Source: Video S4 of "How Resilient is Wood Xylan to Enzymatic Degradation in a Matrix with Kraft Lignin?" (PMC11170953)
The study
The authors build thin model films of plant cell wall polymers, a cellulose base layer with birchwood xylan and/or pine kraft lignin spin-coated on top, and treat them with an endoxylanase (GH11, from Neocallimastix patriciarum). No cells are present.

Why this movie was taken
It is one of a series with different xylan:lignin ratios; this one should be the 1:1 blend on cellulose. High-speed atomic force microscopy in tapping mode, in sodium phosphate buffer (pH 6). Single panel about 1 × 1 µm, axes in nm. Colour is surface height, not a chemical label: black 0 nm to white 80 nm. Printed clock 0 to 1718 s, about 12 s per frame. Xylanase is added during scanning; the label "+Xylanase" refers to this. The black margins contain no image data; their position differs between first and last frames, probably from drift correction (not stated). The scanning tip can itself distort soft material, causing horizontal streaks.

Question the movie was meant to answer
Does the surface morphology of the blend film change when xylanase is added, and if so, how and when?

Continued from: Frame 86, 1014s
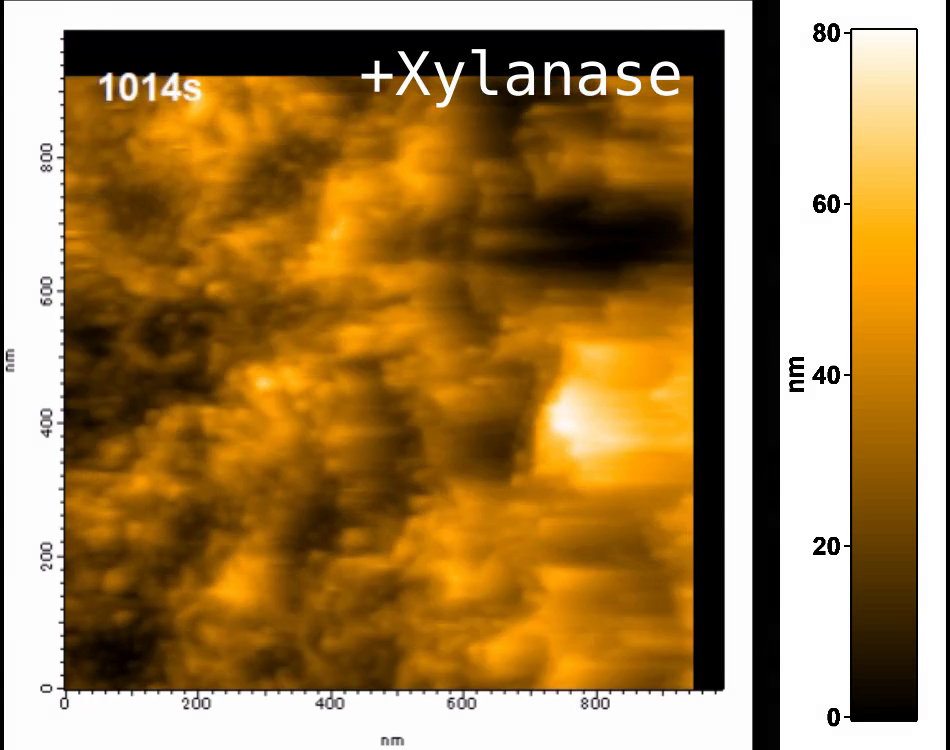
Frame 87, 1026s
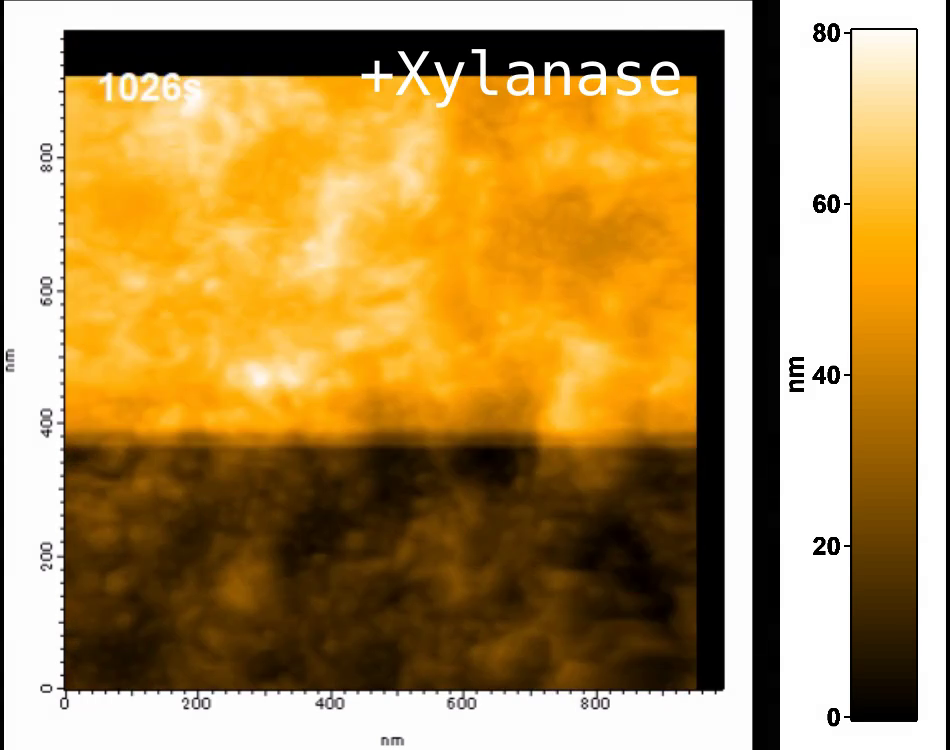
The xylan-lignin film appears intact in plan, and the sudden rise of about 40 nm across its whole width is a height offset, not swelling. The boundary follows the scan lines, spans only a few of them, and cuts through the tall block and the pit beside it, which continue on both sides. Swelling polymer would not rise in a straight line, so the tip or sample probably shifted vertically mid-scan.

The paired points, main ridge and small mounds stay in place. The block reads as a narrow ridge and the large hollow as shallow, but the hollow has been deep since before the label and could not have filled within 12 s. Relief squeezed by the added height range explains both more simply than filling or digestion, though loss of some of the block's cap cannot be excluded in this scan. A pit and fine mounds appear on the low side where the surface was smeared, as expected from better tip tracking. Absolute heights here say nothing about xylan loss.

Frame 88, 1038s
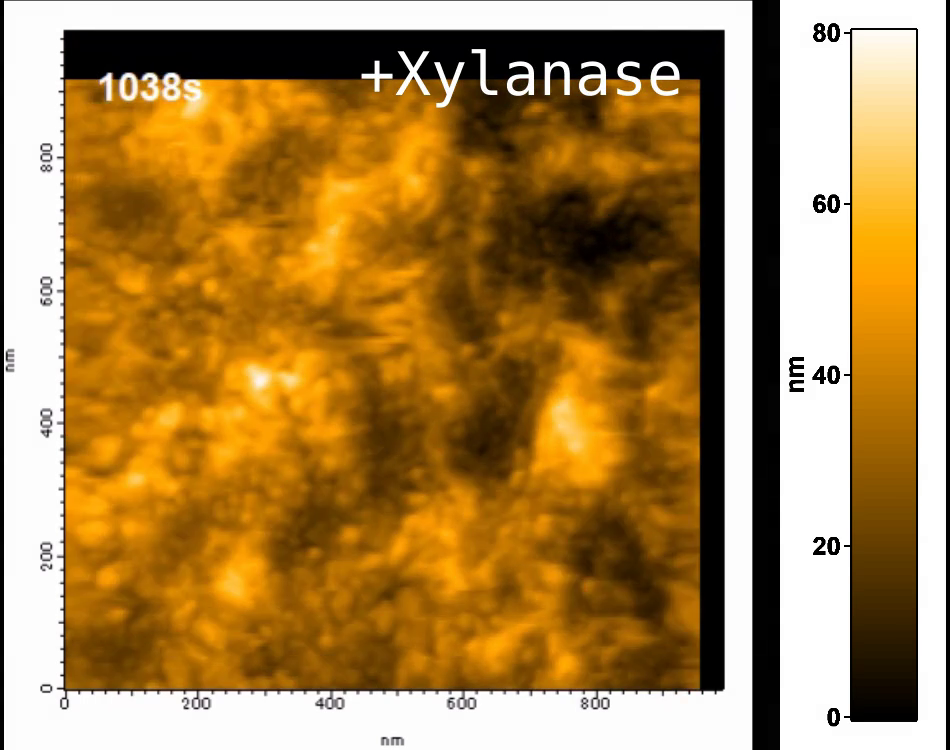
The xylan-lignin film comes through the disturbance with its main aggregates and pits in place, so after about 84 s under the xylanase label there is still no detectable stripping or collapse. The 40 nm step is gone, and the two parts of the field join into one continuous surface, with the paired points and main ridge unmoved. This confirms a vertical offset rather than swelling. The large hollow is deep again.

The tall block returns as a compact aggregate with a peak near 65 nm. That is lower than before, but its whole side of the field reads lower, so tilt and rescaling account for it and its cap was not lost.

One small patch has gone since 1002 s: polymer at the foot of the main ridge, where an aggregate failed before the label, lies roughly 20–30 nm lower, with short streaks beside it. This may be further tip removal at an old weak spot, or the first material freed by xylanase.

Fine grains now show across the film, but better tracking explains them more simply than enzymatic etching. Entanglement and lignin may still hold the framework.

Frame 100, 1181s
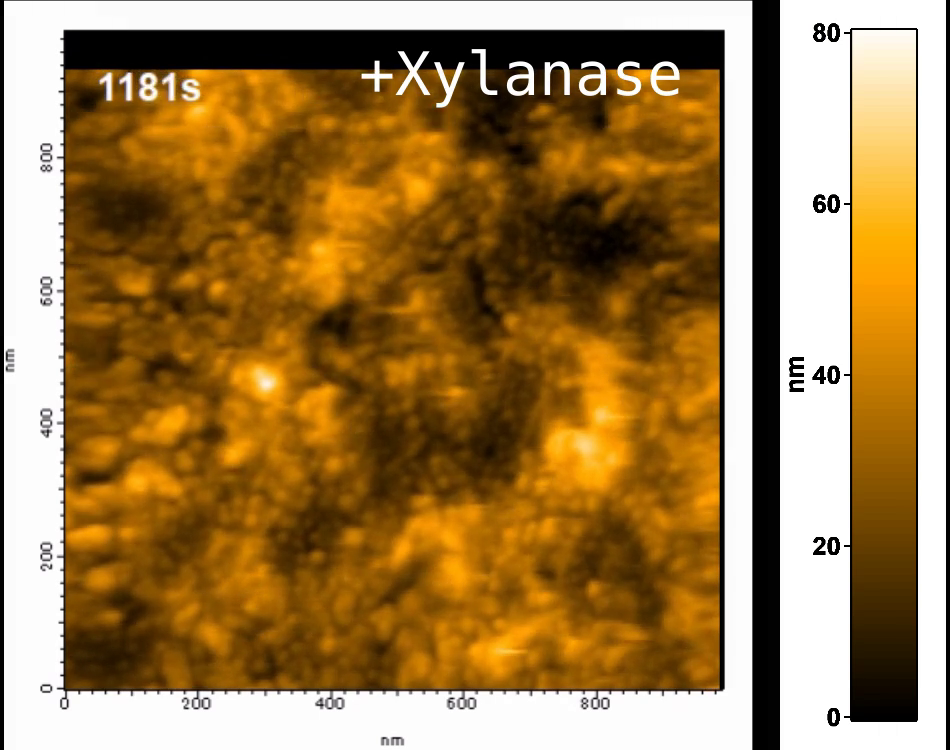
The blend now loses material at several scattered sites, the first change since the label that clearly exceeds the earlier wear. In two minutes about 7–8% of the surface sinks by more than 8 nm relative to its surroundings, against at most about 3% before the label, and almost none rises. By 1050 s a patch below the tall block has dropped, and the gap at the foot of the main ridge widens. One of the paired points streaks at 1109 s and is gone by 1121 s, and the ground beside it follows. From 1121 s the tall block is cut away from one side, leaving a notched, lobed remnant by 1157–1181 s. The low wall between the two central pits sinks until they nearly merge, and a narrow cleft opens. The other paired point and the large hollow persist, so this is patchy erosion, not collapse or a uniform height offset.

Xylanase probably cuts accessible chains that bind neighbouring domains, releasing soluble fragments and loosening aggregates. The more distinct rounded grains could be a resistant, perhaps lignin-rich framework, although a changed tip could also sharpen them. Streaks near some losses suggest the tip removes weakened polymer. Because wear preceded enzyme, only a matched no-enzyme run could settle how much is hydrolysis.

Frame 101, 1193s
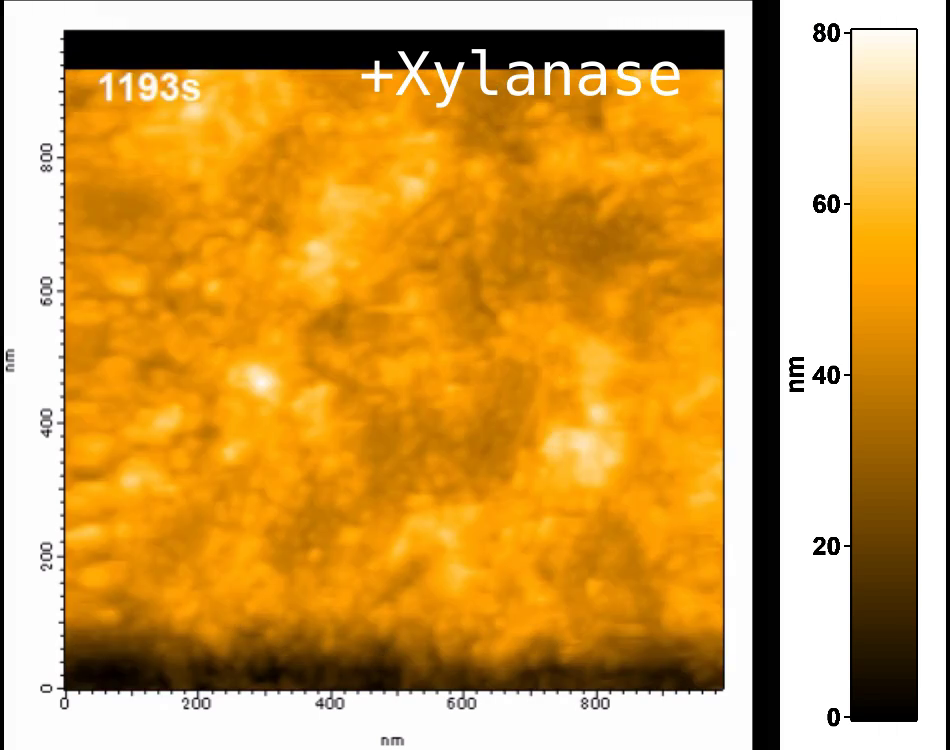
The xylan-lignin film probably did not change in this scan; the apparent rise of roughly 5–10 nm at the peaks and 25–30 nm in the pits is not swelling. The surviving paired point, the notched tall block, the large hollow, the cleft and the merged central pits all keep their positions and outlines. Polymer taking up water or binding enzyme would not lift the whole field within 12 s while leaving a low band across its full width, parallel to the scan lines. A vertical shift of tip or sample near the band, settling over the next lines, explains this better, and the outlying low values probably compress the relief elsewhere.

The pits therefore have not refilled, nor has the lower edge been digested away. The block's missing side and the wall between the pits have not returned, so the losses since about 1050 s look lasting. Xylanase may still be cutting accessible chains, but these heights cannot measure it.

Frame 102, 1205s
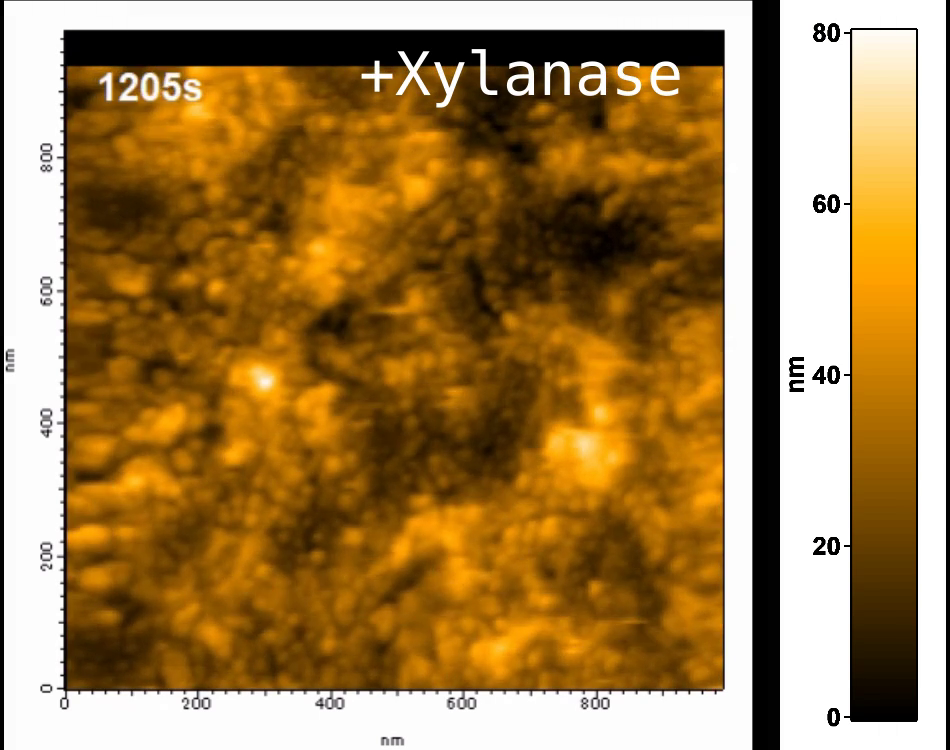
The xylan-lignin film comes out of the height shift with its structure unchanged, which supports reading the previous rise as an offset rather than swelling. The lost height range returns within one scan: the pits drop back by about 25–30 nm and the peaks by much less. Swollen polymer would be unlikely to collapse this fast while every outline stayed in place. Mounds and grains also reappear along the lower edge, so that strip was never digested away.

The eroded sites have not recovered. The tall block is still a notched remnant, the central pits remain merged and the cleft is open, while the single surviving point and the large hollow persist. About 250–275 s after the label, the film therefore looks like a patchily eroded but coherent network of rounded grains. Xylanase has probably removed or loosened some accessible xylan, while entangled or lignin-shielded material holds the rest. A few short streaks along the scan lines suggest the tip still drags loose polymer, but no new loss is clear here.

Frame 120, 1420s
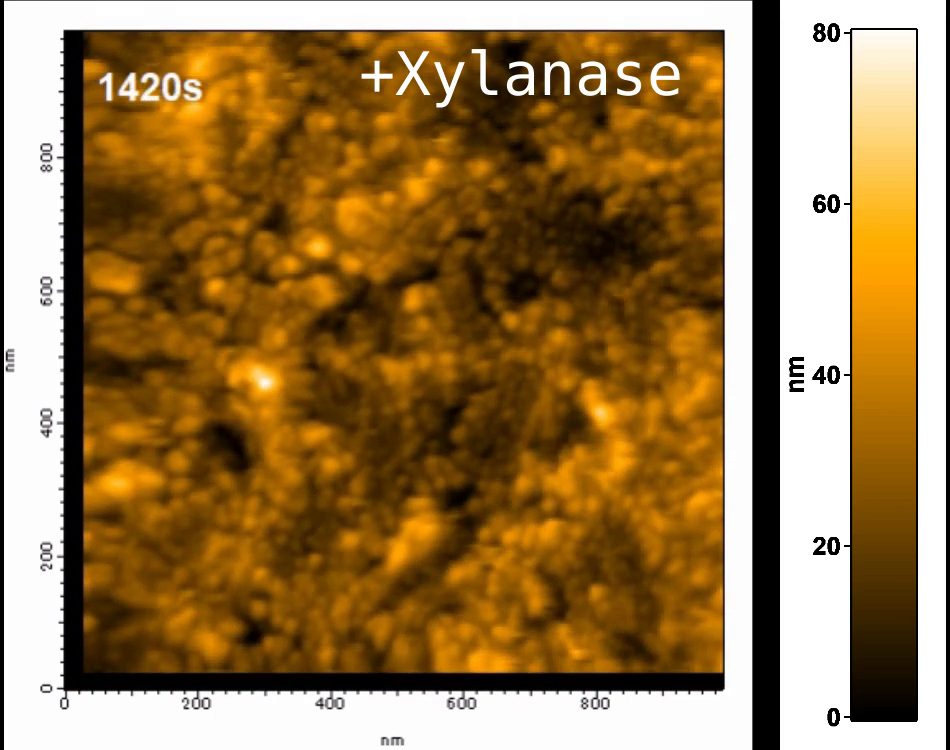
The blend now breaks down faster and in more places than before the label, with whole grains and caps leaving while the surrounding network holds. Next to the surviving point, a small knob rises by 1241 s, sinks by 1276 s and is a persistent pit by 1312 s. Another pit opens near the lower edge by 1276 s. The notched block loses most of its remaining cap between 1276 and 1312 s, then shrinks to a narrow rim. One arm of the arched ridge below the central pits streaks along the scan lines, then disappears by 1420 s beside a newly opened pit.

Xylanase probably cuts xylan chains tethering neighbouring domains, so aggregates loosen, briefly protrude and are carried off, perhaps by the tip. The pre-label aggregate also showed a lip and streaks before failing, so enzyme may be accelerating an existing weakness rather than creating a new one. The unchanged surviving point and increasingly distinct rounded grains suggest resistant material, possibly lignin-shielded, though height cannot identify it.

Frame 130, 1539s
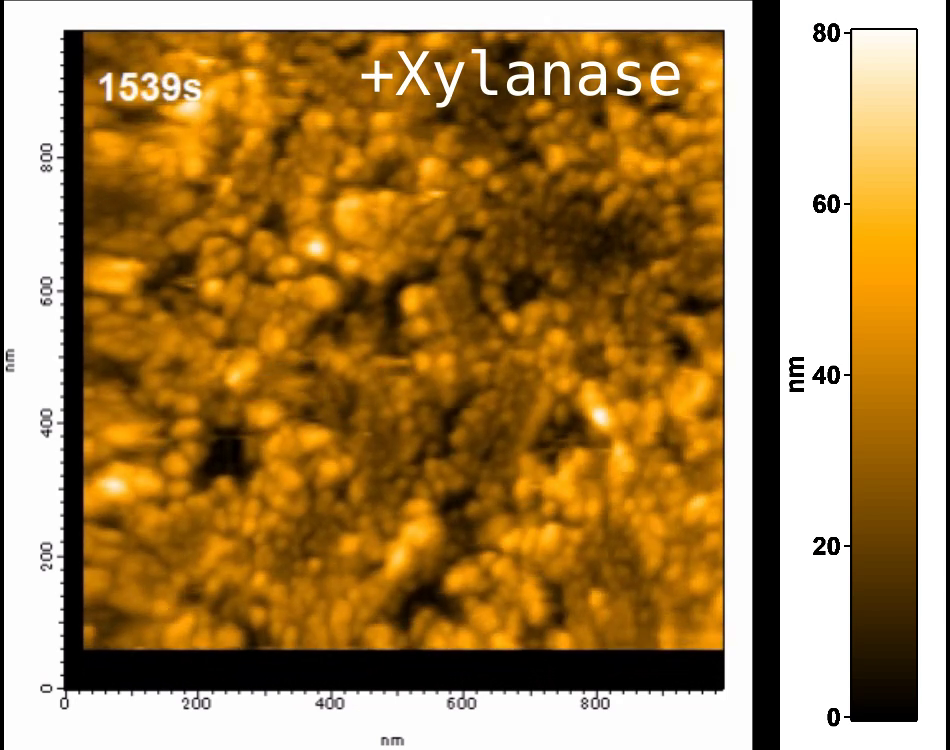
The blend now loses even its most durable aggregate, so patchy loosening is reaching structures that had withstood the earlier erosion. The surviving point is intact through 1515 s, lower and smeared along the scan lines at 1527 s, and gone by 1539 s, leaving only a low knob beside it; the site has dropped by roughly 40 nm. My suggestion at 1420 s that its persistence marked resistant, possibly lignin-shielded material was premature.

Its loss follows slower undermining nearby: the adjacent pit widens by 1455 s. Elsewhere, the elongated mound below the central pits narrows by about 1479 s, and a new pit opens at its foot between 1503 and 1539 s, with a brief streak along the scan lines.

Xylanase probably cuts xylan tethers around and beneath aggregates until the tip or buffer removes them whole; toppling over one or two scans fits detachment better than gradual dissolution. The general rise and stronger relief that begin at 1527 s, as the tallest peak starts to go, are height rescaling, not swelling, because every other structure grows in proportion. The grainy network remains continuous.

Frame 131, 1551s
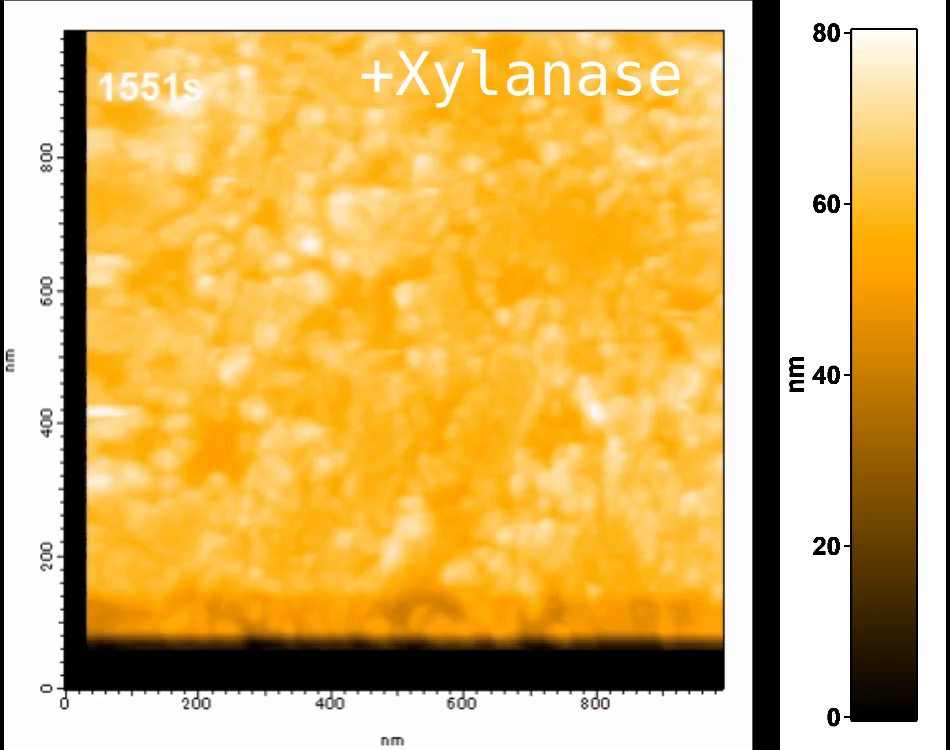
The xylan-lignin film probably did not change in this scan. The surface reads roughly 40 nm higher in the pits but only about 15–20 nm higher at most mound tops, a compressed height scale rather than swelling. Polymer taking up water or binding enzyme should not lift the whole field within 12 s while leaving a low band across its full width, parallel to the scan lines and falling to near zero at its edge. As at 1193 s, a vertical shift of tip or sample is more likely, with the outlying low values flattening the rest.

The tall knobs, the elongated mound below the central pits and the deep pits keep their places, so the pits have not refilled and the network remains coherent. A short new streak at one side of the field could be loosened polymer dragged by the tip, or poor tracking. Xylanase may still be cutting accessible tethers, but these heights cannot measure that; the next level scan must show whether any grains were lost.

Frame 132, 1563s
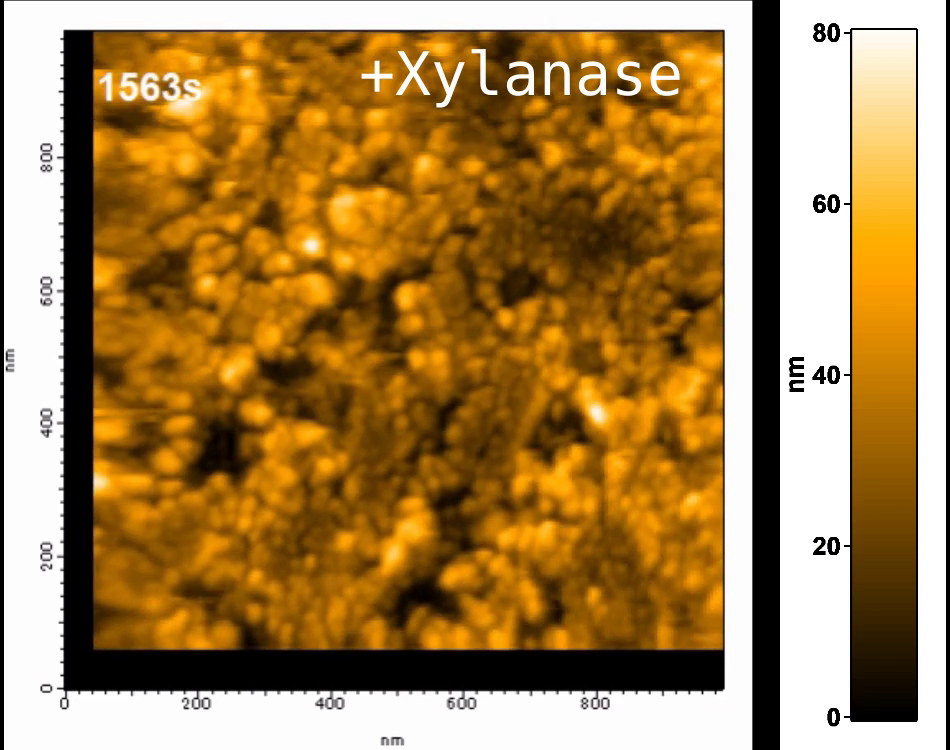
The xylan-lignin film comes through the height shift still coherent, so the 1551 s rise was an offset with compressed relief, not swelling, but one further piece is now clearly missing. Beside the knob left by the vanished point, ground that still bridged the grains at 1539 s is a dark pit at 1563 s, roughly 100 nm across and 25–30 nm deeper. Removal of the point was thus followed within two scans by loss of its base, as if xylanase had weakened the whole attachment and the tip or buffer carried off the rest.

Elsewhere the pits fall back by roughly 40 nm and most mound tops by less, while outlines stay put. The lower strip again shows mounds and a deep pit, so it had not been digested away. The tall knobs, the elongated mound and the pit at its foot persist.

About ten minutes after the label, the film is a continuous grainy network. A narrow, straight ridge beside one pit was already faintly present; it could be a strand uncovered by erosion, but height cannot identify its polymer. Entangled or lignin-shielded chains probably hold the remainder.

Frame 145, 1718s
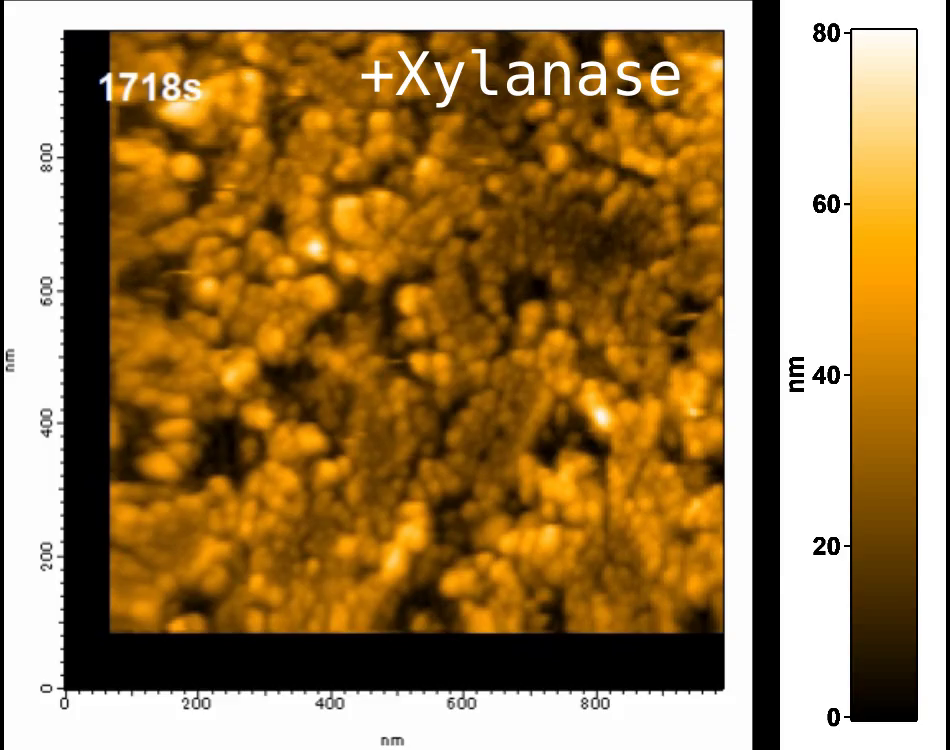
The blend keeps opening in patches but does not come off as a layer, so about 13 minutes after the label xylanase has probably roughened the film rather than stripped it. The material between the knobs beside the deep pit, near where the last point stood, sinks gradually, leaving them as separate islands, and a small grain stands inside the pit from about 1575 s onward. Pits near the lower edge also become broader or clearer. The broad, lobed mound at the end of the old branched ridge survives to 1718 s.

Erosion slows: in the last two minutes about 3–4% of the surface sinks by more than 8 nm, roughly half the earlier rate with enzyme, as expected if the reachable xylan is running out or the enzyme is being captured. Both tall knobs, the elongated mound and the straight ridge persist, held perhaps by entangled or lignin-shielded material. The pit grain could be uncovered, displaced or simply better tracked by the tip.

Overall, morphology changes unevenly, mainly from about 1050 s, but pre-label wear prevents assigning all of it to hydrolysis, and persistent relief does not prove xylan remains.

